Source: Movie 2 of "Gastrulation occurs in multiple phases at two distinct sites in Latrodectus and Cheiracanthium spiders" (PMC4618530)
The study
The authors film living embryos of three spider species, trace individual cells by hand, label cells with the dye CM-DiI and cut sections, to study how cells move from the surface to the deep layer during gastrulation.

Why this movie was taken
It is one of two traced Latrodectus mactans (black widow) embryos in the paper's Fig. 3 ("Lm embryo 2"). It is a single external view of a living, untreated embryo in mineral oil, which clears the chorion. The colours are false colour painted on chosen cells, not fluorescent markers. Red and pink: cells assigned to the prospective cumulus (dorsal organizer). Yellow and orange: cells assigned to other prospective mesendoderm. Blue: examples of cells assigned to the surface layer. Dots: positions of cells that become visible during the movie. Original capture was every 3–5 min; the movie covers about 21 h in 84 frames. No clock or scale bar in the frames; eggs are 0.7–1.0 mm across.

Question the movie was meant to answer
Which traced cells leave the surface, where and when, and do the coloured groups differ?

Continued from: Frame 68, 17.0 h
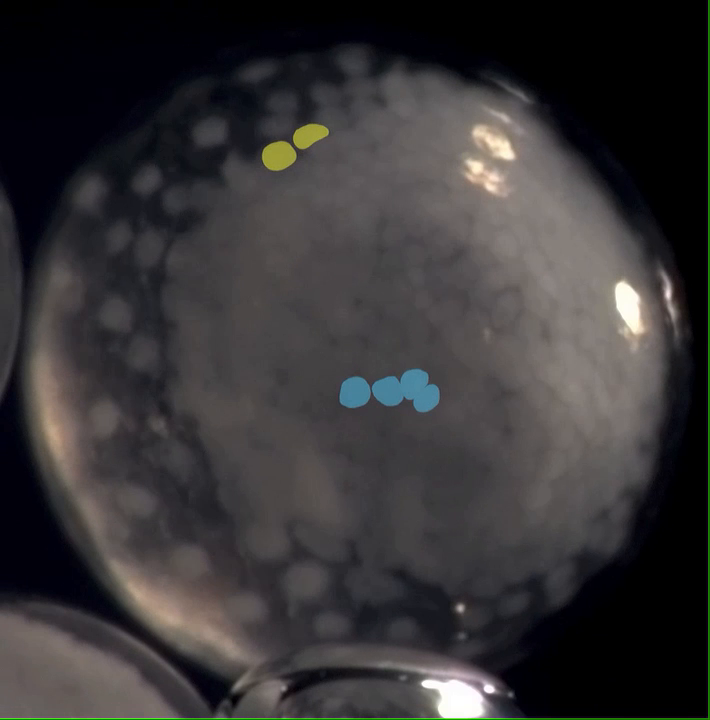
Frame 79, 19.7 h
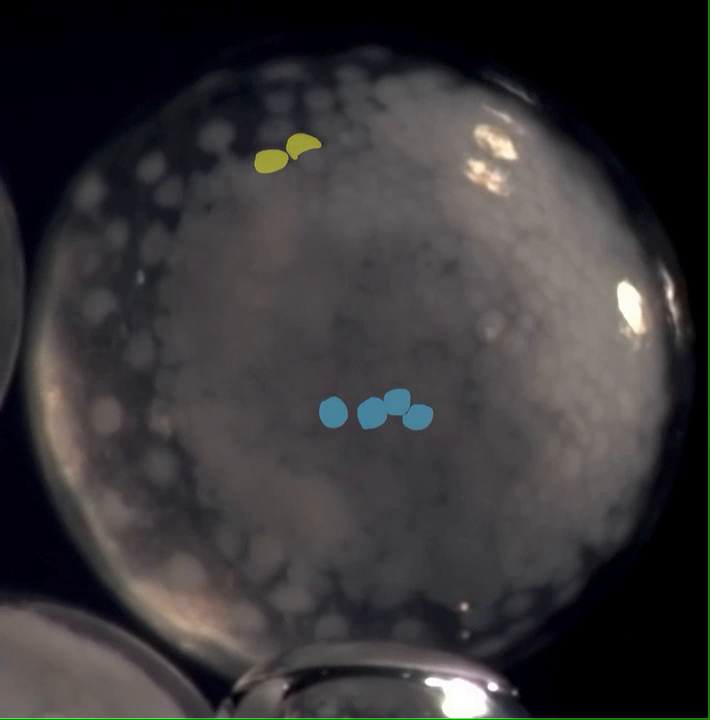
The embryo has probably finished internalizing traced cells near the former cumulus site, and its surface layer is now rearranging gently. All four surface-assigned daughters stay exposed, with no sustained shrinkage. Their chain lengthens by roughly an eighth, as the overlapping pair slides apart and a gap opens beside the outlying cell. Rotation near the middle of the face should not stretch them much, so neighbours are probably slipping between them or the sheet is spreading slightly. Either would help keep the surface covered, but few cells are traced.

The two distant mesendoderm cells also remain exposed at the sheet's margin. One is flatter from about 18.0 h, and the other becomes a notched crescent only at 19.7 h, perhaps overlapped by a neighbour or starting to constrict. Neither is yet committed ingression.

The surface group and a large extraembryonic cell near the sheet's edge shift together, while cells near the embryo's limb move less, again fitting slow rotation seen in projection.

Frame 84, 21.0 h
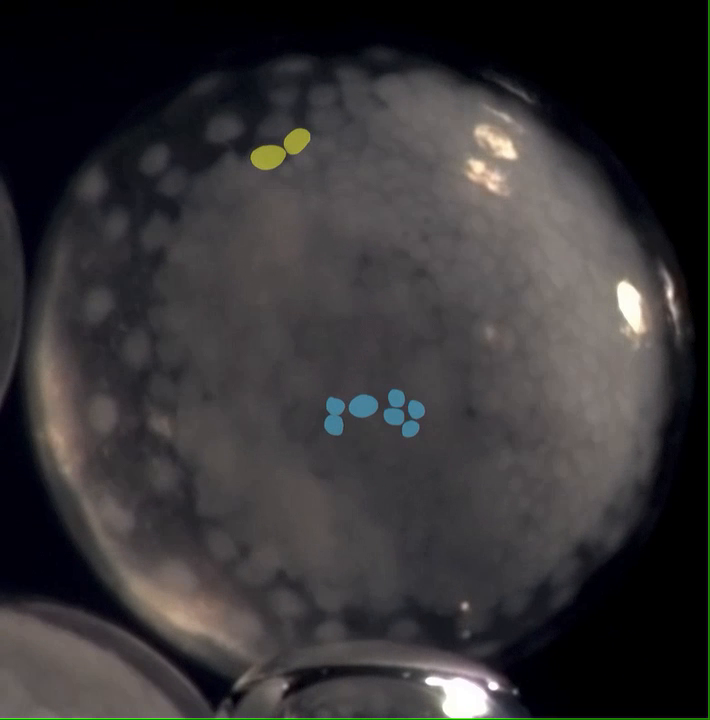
The surface layer is dividing again, and its cells are staying at the surface. The outlying surface-assigned cell and the one at the opposite end have each split by 20.0 h, and a third follows by 20.7 h. The fourth only elongates by 21.0 h, perhaps ahead of its own division. The seven cells come from cells that last divided at about 8–9 h, so this lineage cycles roughly every 11–12 h, in loose synchrony. Paired daughters, each about half the mother's area and lying side by side, indicate division within the plane of the sheet rather than ingression. The chain has shortened slightly, so the lengthening I linked to spreading has not continued.

Neither distant mesendoderm cell has left by the final frame. The crescent-shaped one loses its notch by 21.0 h, favouring temporary overlap or deformation over constriction.

Across the movie, the traced groups differ clearly: cumulus cells left first, central mesendoderm followed, and surface lineages divided but stayed outside.

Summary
The blastoderm of this black widow embryo condensed into a germ disc while traced cells left its surface one at a time. Each shrank to a point while neighbours closed over it and no lasting pit formed, which fits ingression, probably by apical constriction. At 0.0 h, large cells covered the visible face. The six cumulus-assigned cells left first, from about 0.8 to 6.3 h. The flanking mesendoderm followed from about 6.6 h, starting near the cumulus site and tending to spread outward; the last traced central cell was gone by 15.2 h. Meanwhile the blastoderm condensed: by about 5.6 h a dense sheet met a darker region of widely spaced nuclei, probably large, yolky extraembryonic cells as in *Parasteatoda* [PMC4982120]. Condensation went on until about 13.4 h. From about 8.5 h the embryo also rotated, bringing the disc into fuller view by 14.9 h. The surface-assigned cells stayed outside, dividing at 8–9 h and again from 20 h. Inward movement after closure, and cumulus signalling, are not visible here.

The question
Partly answered; for timing and order among these cells, the answer is clear. All six cumulus-assigned cells left before any other traced mesendoderm: three remain at 4.0 h, none by 6.3 h. Flanking mesendoderm left from 6.6 to 15.2 h, on both sides of the cumulus site, so the two groups follow each other closely rather than with a long gap. Two distant mesendoderm cells never left, so that group is not uniform. Both surface lineages stayed outside, reaching seven cells by 21.0 h. The limits are few traced cells, groups assigned by the authors, a view near the embryo's limb, painted outlines that may follow pale cytoplasm rather than membranes, and no depth information, so disappearance does not show destination or fate.

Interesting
1. Four cumulus cells ingressed before the dense sheet had a clear edge (0.8–4.6 versus about 5.6 h). Ingression may not require a finished disc; in *Parasteatoda* too, the central cluster delaminates during disc formation [PMC5574703]. I am fairly confident of the order, but less of independence. Test: film several embryos from both sides, and block condensation or contractility locally.

2. Some ingressing cells shrank, re-expanded and shrank again, including one at 9.4–10.6 h. This suggests pulsed constriction with an imperfect ratchet. Confidence is moderate to low: frames are about 15 min apart, outlines are hand-traced and foreshortened, and division explains some changes. Test: measure apices at higher frame rate with membrane and myosin labels, then inhibit myosin.

3. Two mesendoderm-assigned daughters, born by 11.4 h at the sheet's margin, stayed outside for over 9 h, while daughters born near the cumulus often sank within hours. They approached the centre until about 13.4 h, then stopped. Position may set entry time, probably with a separate marginal route: *Parasteatoda* cells also enter at the rim [PMC4982120], and the same study's films describe rim ingression in *Latrodectus*. I am sure of the delay, not its cause. Test: label marginal cells with CM-DiI, follow them longer, section, and transplant cells between centre and margin.

